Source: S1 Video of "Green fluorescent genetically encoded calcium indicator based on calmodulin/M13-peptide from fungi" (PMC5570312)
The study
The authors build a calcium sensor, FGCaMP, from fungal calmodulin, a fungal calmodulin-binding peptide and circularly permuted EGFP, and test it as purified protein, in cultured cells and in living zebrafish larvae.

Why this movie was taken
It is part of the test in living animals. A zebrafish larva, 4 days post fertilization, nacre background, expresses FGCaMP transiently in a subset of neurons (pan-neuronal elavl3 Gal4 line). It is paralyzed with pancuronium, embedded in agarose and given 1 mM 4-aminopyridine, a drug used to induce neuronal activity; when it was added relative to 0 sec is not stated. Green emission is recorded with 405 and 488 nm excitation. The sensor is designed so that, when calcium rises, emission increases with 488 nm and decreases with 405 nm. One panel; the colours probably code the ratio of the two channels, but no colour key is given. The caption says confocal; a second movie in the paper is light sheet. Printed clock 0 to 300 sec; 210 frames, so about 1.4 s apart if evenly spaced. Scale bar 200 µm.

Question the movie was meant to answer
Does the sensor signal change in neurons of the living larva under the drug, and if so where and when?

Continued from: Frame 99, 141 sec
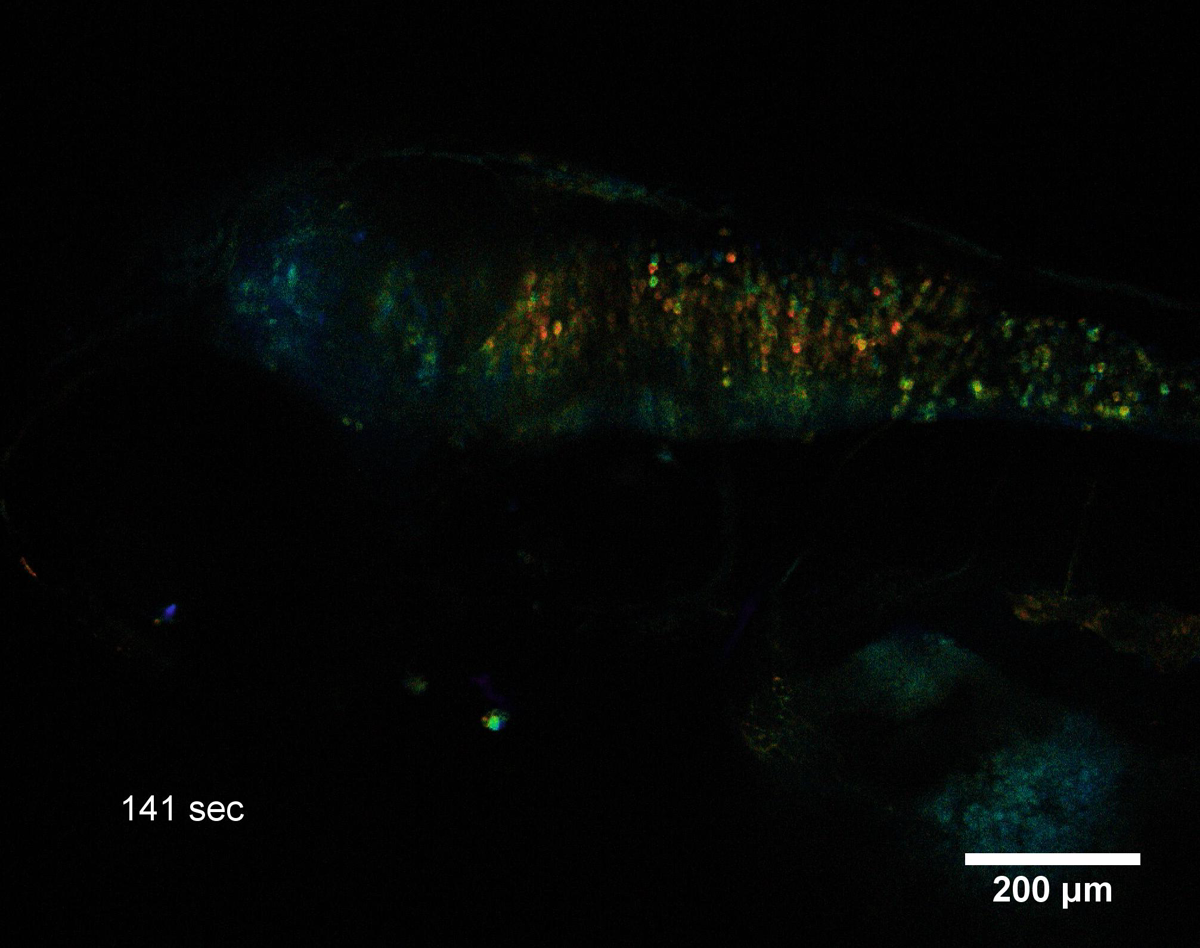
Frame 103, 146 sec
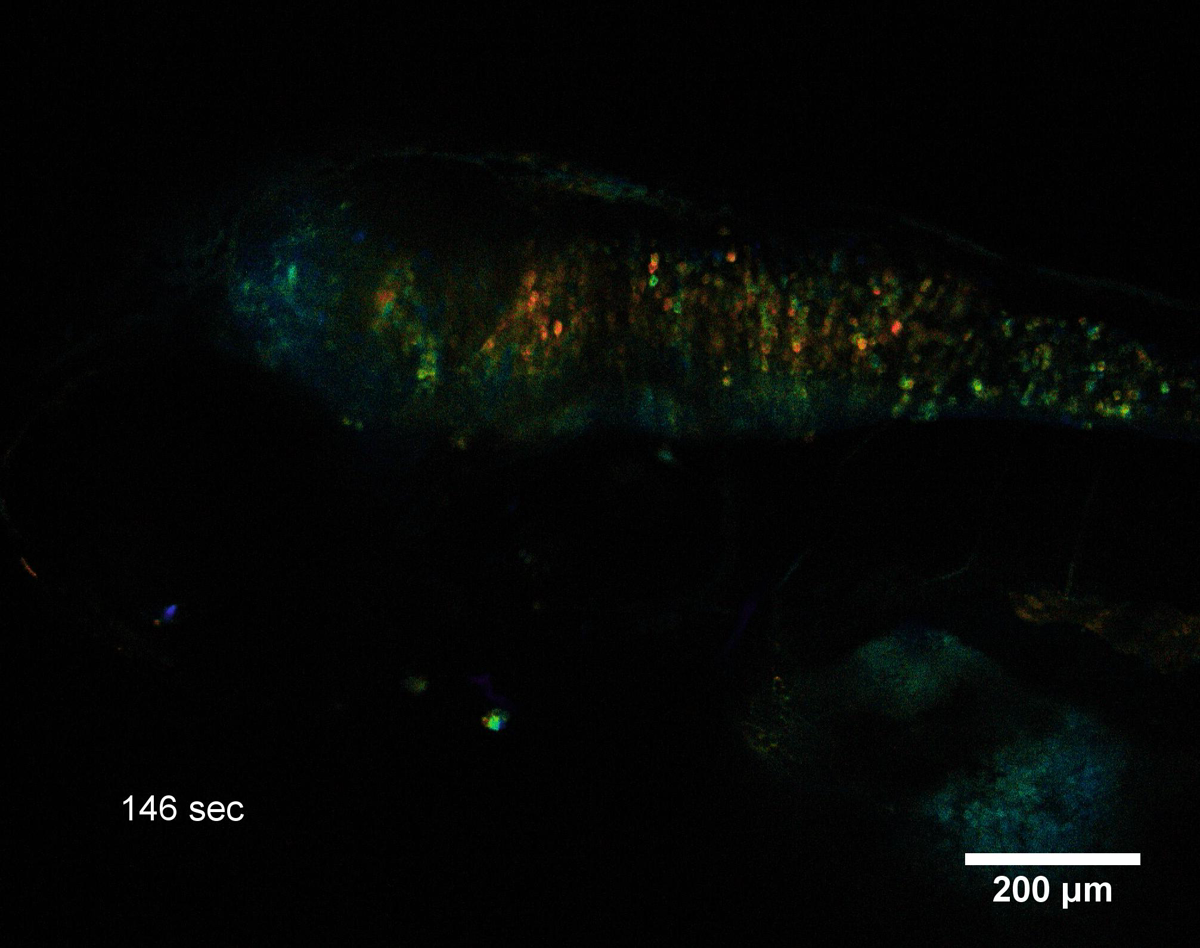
The wave of activity is now entering the next brain region forward, probably around the midbrain-hindbrain border, while the caudal hindbrain and cord seem to begin recovering. The group ahead of the rostral hindbrain, which had begun only a small rise by 141 sec, climbs steadily: its ventral cluster shifts its ratio by 144, and its dorsal part shifts most strongly by 145 to 146. The rostral hindbrain gains a little more and nears its plateau, and a small cell beneath the border group emerges by 145 to 146. The front of the brain shows only a modest shift, with no gain in brightness.

This region-by-region delay supports stepwise recruitment: axons from active hindbrain neurons probably deliver transmitter release enhanced by 4-aminopyridine until each next circuit ignites. Slow diffusion of extracellular potassium could also contribute, but this sensor cannot test that. In the caudal hindbrain, several cells and the ventral haze slip back modestly, as if calcium clearance now exceeds entry, and cord cells do so at least as much. The yolk changes far less, so opposite trends within the brain favour calcium over optical drift.

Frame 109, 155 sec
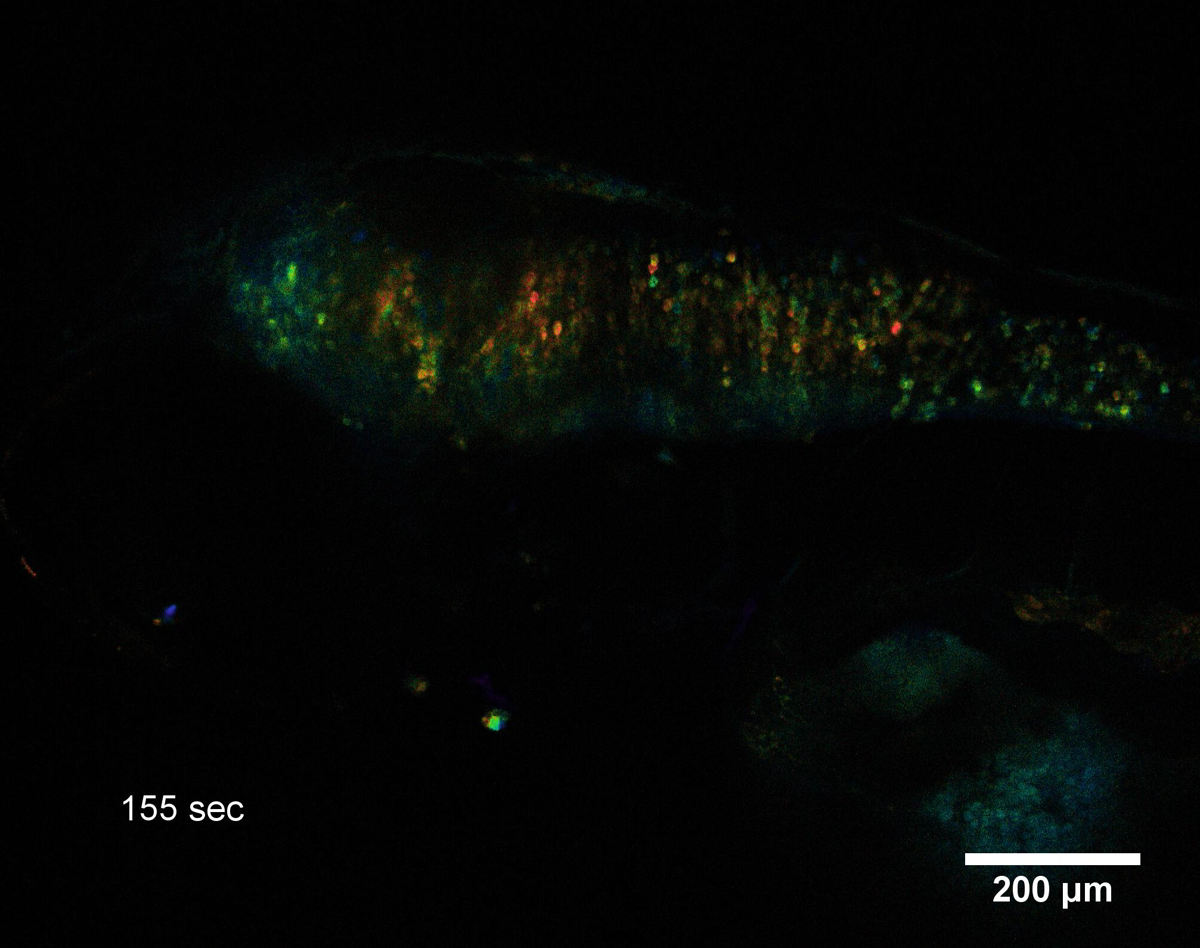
The front of the visible brain is now joining, so the calcium wave has reached the last labelled region ahead of it as its origin recovers. This region lies above the rear of the eye, so it is more likely optic tectum than forebrain. Its haze and scattered cells, whose ratio had only crept up until 146 sec, brighten and shift from about 149 to 151 and keep climbing to 155, with one neuron at its caudal edge emerging by 151. The ventral cluster at the midbrain-hindbrain border also rises further, while the rostral hindbrain roughly holds.

From the front of the jointly rising mid-hindbrain, the wave has covered roughly 350 µm in about 20 s, or some 16 µm/s, near 1 mm/min. That fits stepwise synaptic recruitment. It is slower than the 2 to 9 mm/min of spreading depolarization in human cortex (PMC5602748), but a potassium- or glutamate-driven wave in this small brain remains possible.

Many caudal hindbrain cells and their ventral haze fall back, and cord cells do too, probably as firing wanes and pumps clear calcium. A few neurons stay high, so recovery is cell-specific. The yolk shows no matching rise.

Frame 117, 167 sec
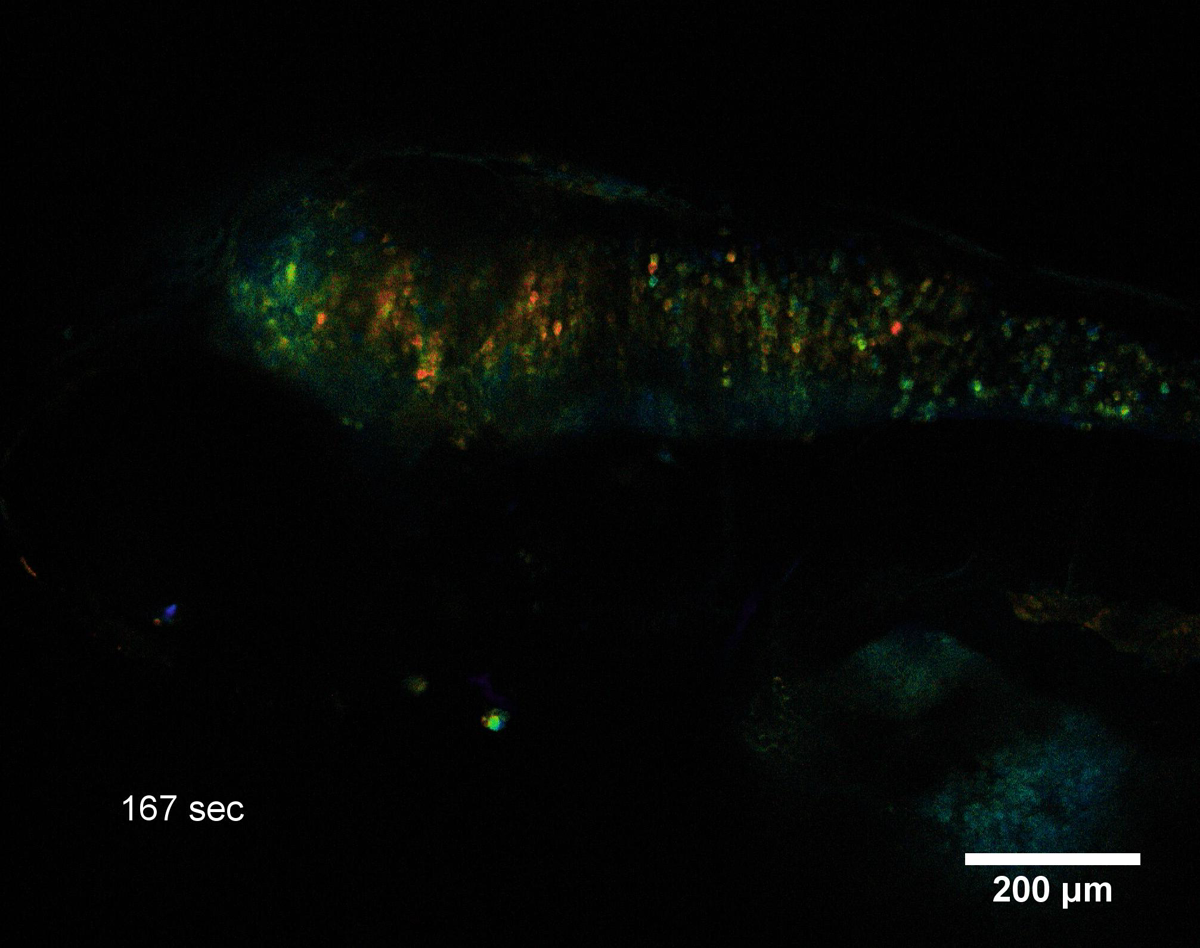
The calcium wave is now at its forward end, still building at the midbrain-hindbrain border and in the probable tectum while the hindbrain recovers behind it. The neuron at the caudal edge of the tectal region climbs steeply from 155 to 161 sec and then holds, and the haze and many cells around it rise more gradually. The ventral cluster at the border keeps climbing to about 165, some of its cells joining only after 159, and a small cell and faint tissue beneath it follow by 165.

Recovery follows roughly the order of recruitment. The caudal hindbrain and cord keep falling, and the rostral hindbrain starts to slip by 167. Each region probably ends its own burst, through transmitter depletion, calcium-activated potassium channels, sodium-pump activity or depolarization block, and then pumps and exchangers lower its calcium; slow sensor release could stretch the decline. A bright caudal hindbrain neuron stays high, perhaps still firing or clearing calcium poorly. The yolk barely changes.

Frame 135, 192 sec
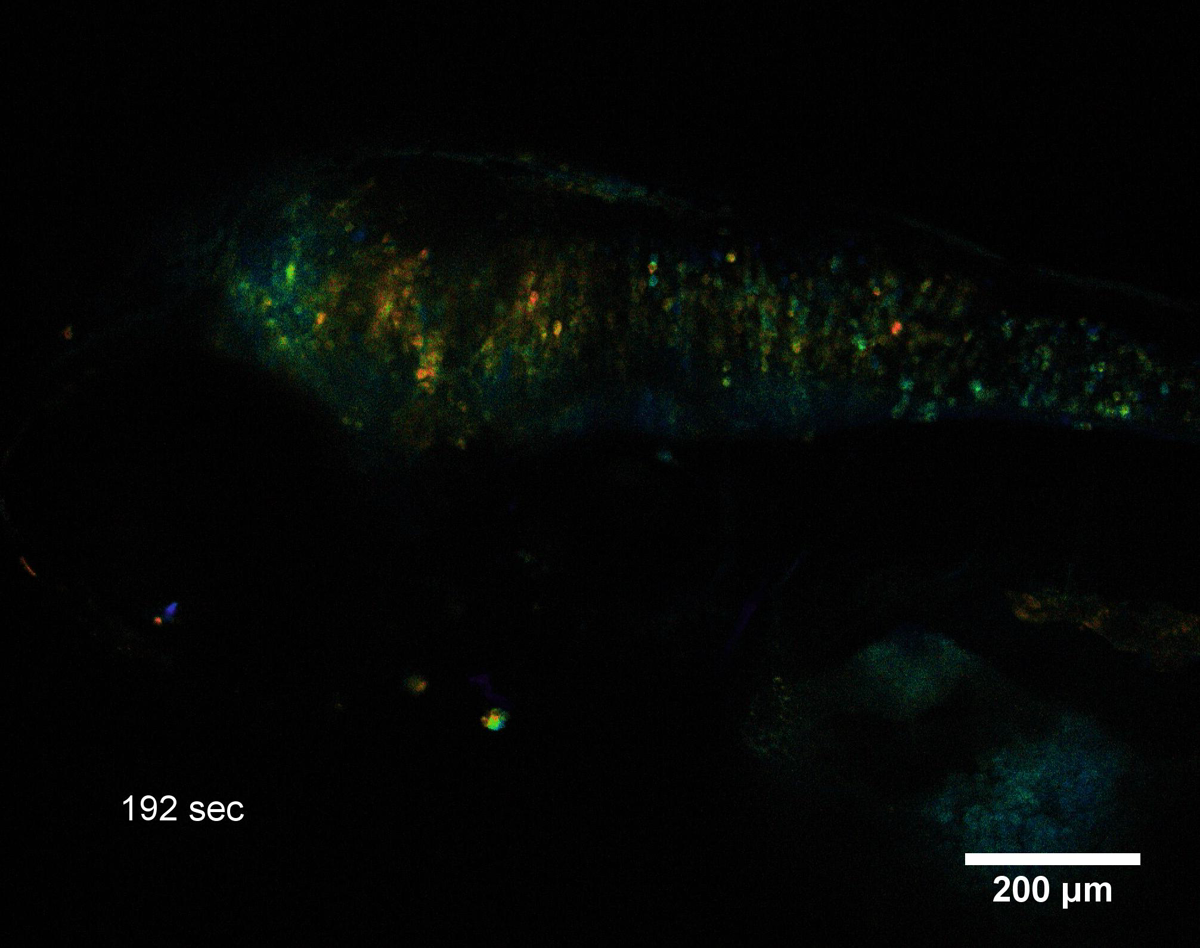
The burst is now ending along the whole brain: calcium is falling in the border region and probable tectum too, and no second wave follows. In the rostral hindbrain, neurons decline gradually and at different rates, one falling faster than its brighter neighbour and another hardly at all. The dorsal border group and the neuron at the caudal edge of the tectal region slip back gradually through 192 sec. The ventral border cluster, among the later recruits, stays relatively high, and the cord and caudal hindbrain keep drifting down.

This decline takes tens of seconds, whereas the caudal hindbrain's joint rise was steepest over about 3 s and essentially complete within about 10. Pumps and exchangers usually clear a spike's calcium far faster, so residual firing under 4-aminopyridine, mitochondria slowly releasing stored calcium, or slow sensor unbinding probably stretches it. The persistent caudal hindbrain neuron barely falls, so recovery still differs between cells. The yolk and gut change little, which argues against a purely optical decline.

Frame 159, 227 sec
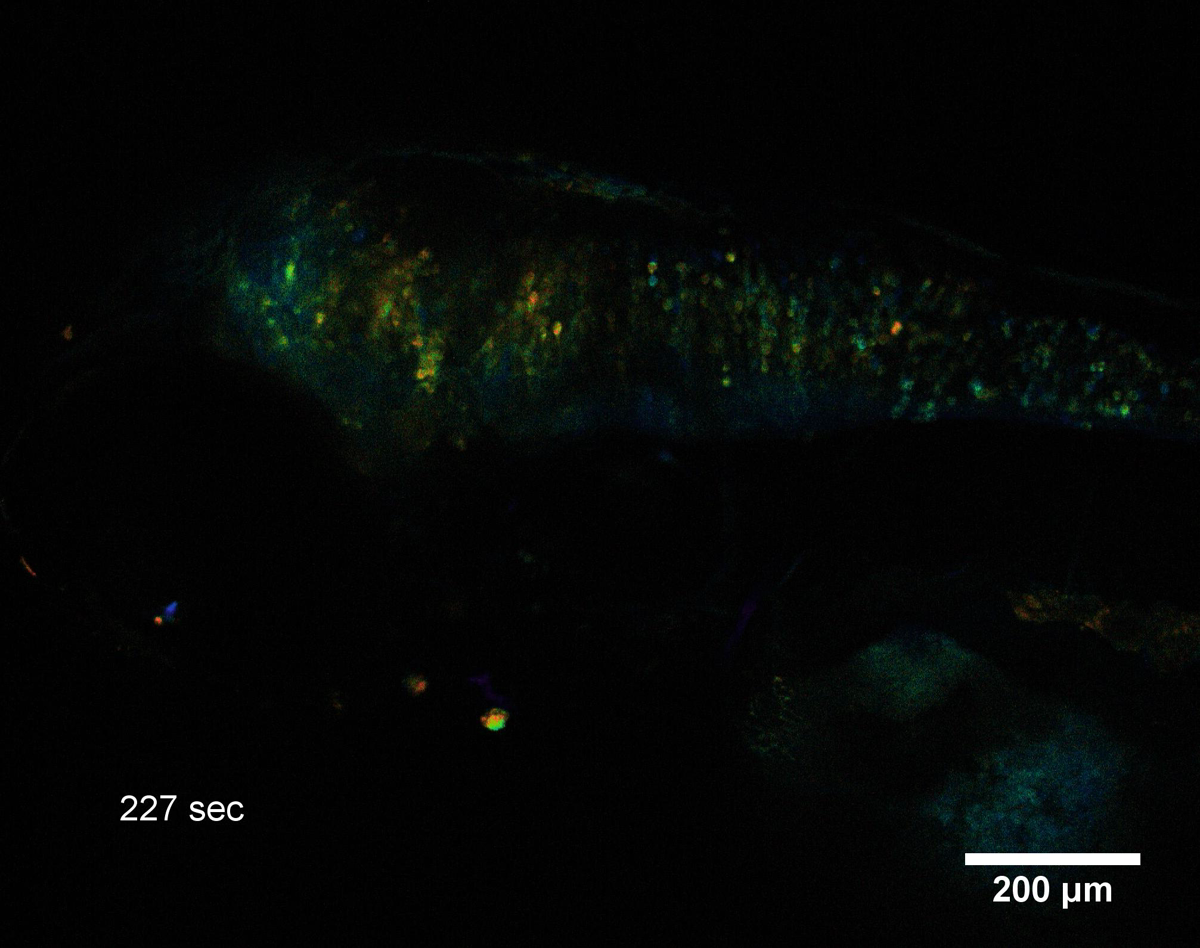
The brain keeps recovering slowly, and its last strongholds of high calcium are now giving way. The ventral cluster at the midbrain-hindbrain border, still high at 192 sec, slips back cell by cell from about 204 to 210 and is clearly lower by 227. The neuron at the caudal edge of the tectal region falls at least as far, the dorsal border group more gently, and no region of the brain starts a new joint rise. Even the persistent caudal hindbrain neuron weakens towards 227, so it was probably slow to recover rather than permanently overloaded with calcium.

The quiet lasts although 4-aminopyridine is presumably still present. The circuits may therefore be in a refractory phase, with transmitter stores refilling and sodium pumps holding neurons hyperpolarized, as known after seizures in other preparations. This movie cannot tell that from low-level firing too sparse to synchronize. The border region remains far more shifted than the caudal hindbrain and cord, although before the burst it was no more shifted than they were, consistent with its later and stronger recruitment. The yolk and gut barely change.

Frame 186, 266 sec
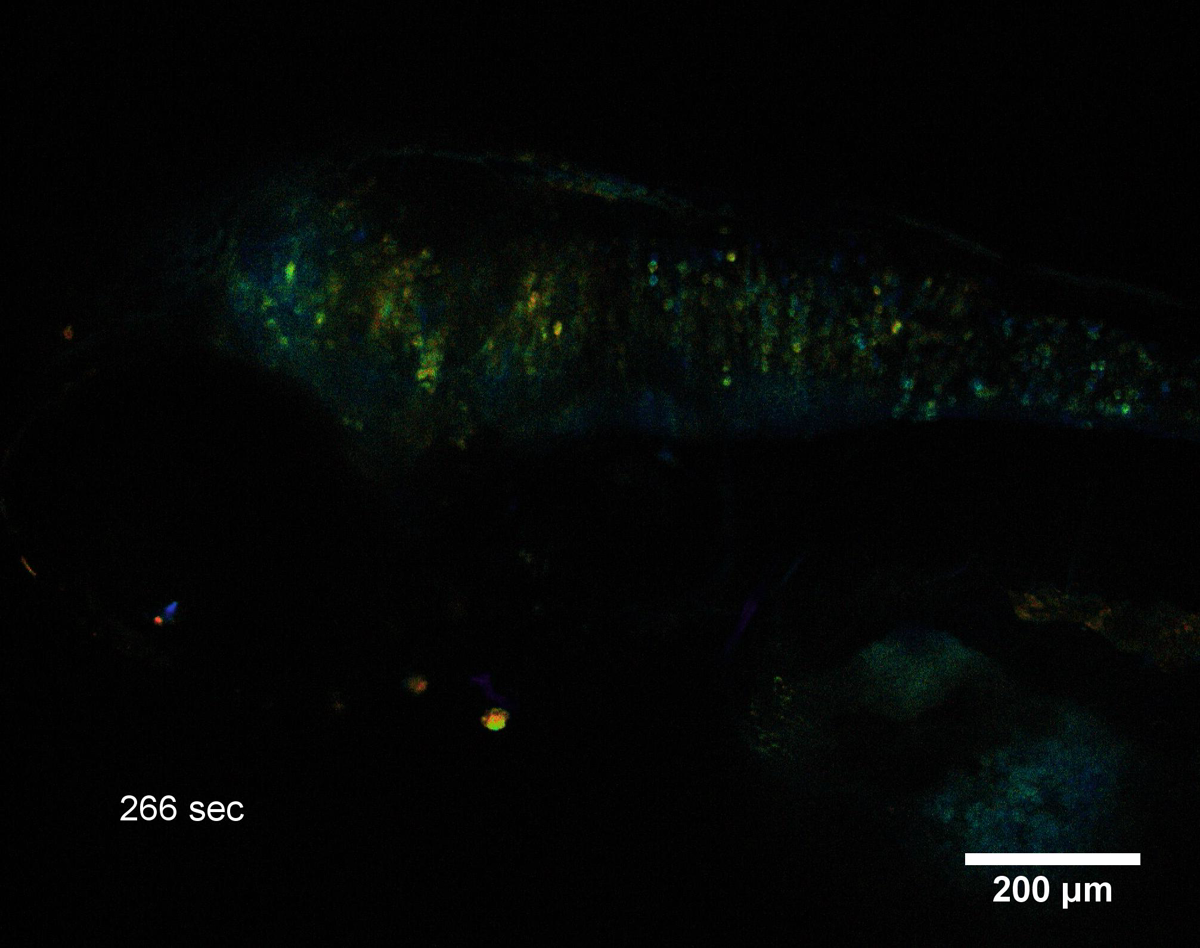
The brain is still settling, and the caudal hindbrain neuron that had stayed high since the burst is now recovering too. It keeps most of its shift until about 240 sec, then slips back by 247 to 253 and continues down. This supports slow recovery rather than permanent calcium overload; probably its repeated firing finally stopped, letting pumps and exchangers gain on entry, or mitochondria finished releasing stored calcium.

The ventral border cluster and the group above it decline steadily across the interval. They remain more shifted than the cord, which could be residual calcium or low-level firing; a higher resting ratio is unlikely, because before the burst they were no more shifted than the cord. The probable tectum and the cord fall only a little.

No region begins a new joint rise, so the quiet now outlasts the spread of the wave, consistent with a long refractory phase. The yolk and gut hold almost steady, and a single neuron's distinct drop is in any case hard to explain optically.

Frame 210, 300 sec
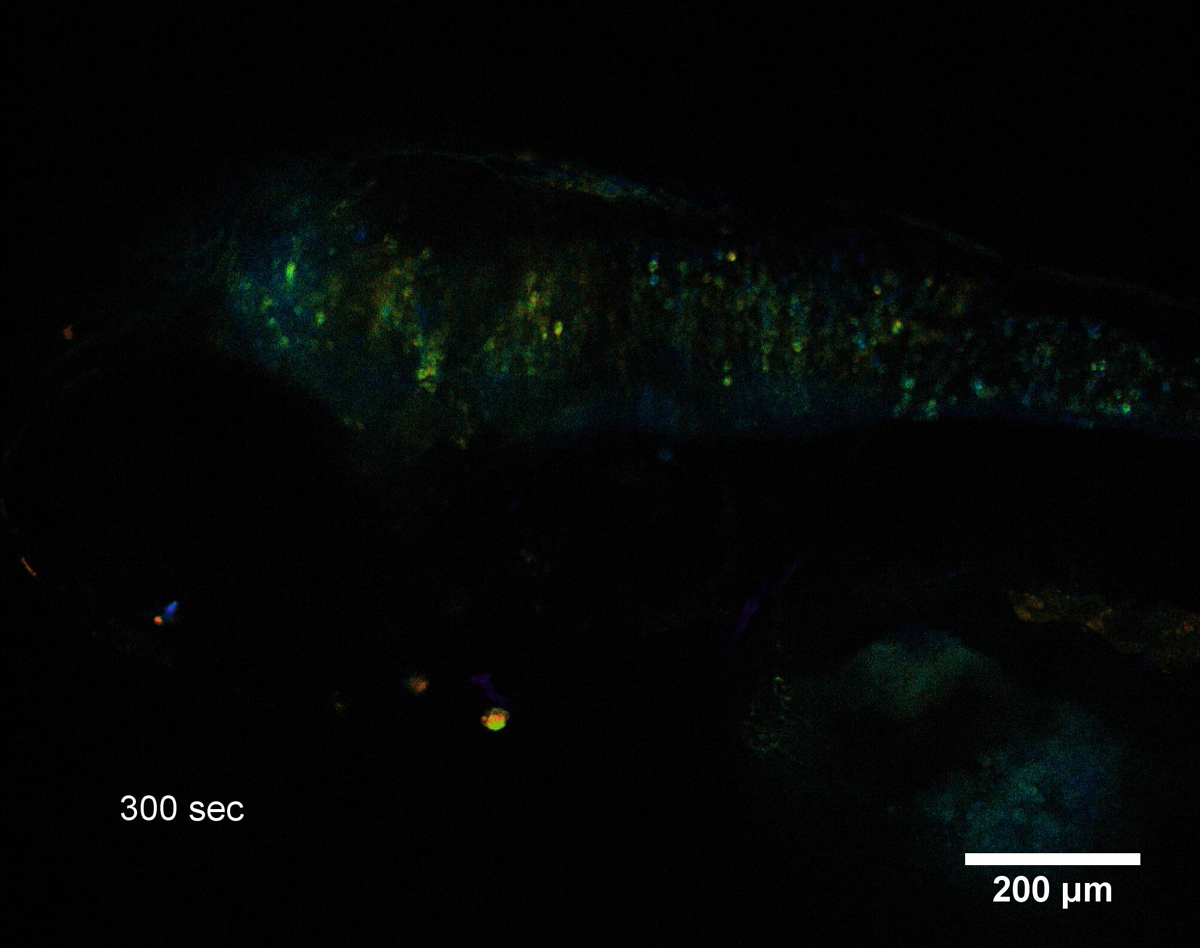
The brain stays quiet to the end, with only the tail of calcium recovery still running. The border group and a few rostral hindbrain neurons slip back slightly further between 266 and 300 sec, while the probable tectum, caudal hindbrain and cord nearly hold. Pumps and exchangers are probably removing the last excess calcium, although a change this small and gradual could be partly optical. The border region's remaining difference from the cord is probably slow clearance or residual firing, because it began the movie no more shifted than the cord.

No second wave appears in the roughly 150 s after the first reached the front of the visible brain. The circuits may still be refractory, or such waves may simply be rare; one event cannot separate these.

The sensor therefore reports scattered single-neuron rises, then one joint rise from the mid-hindbrain into the cord that travels forward and decays slowly without fully returning to its starting ratio. That fits 4-aminopyridine-driven excitation, but without a drug-free period the movie alone cannot prove the drug caused it.

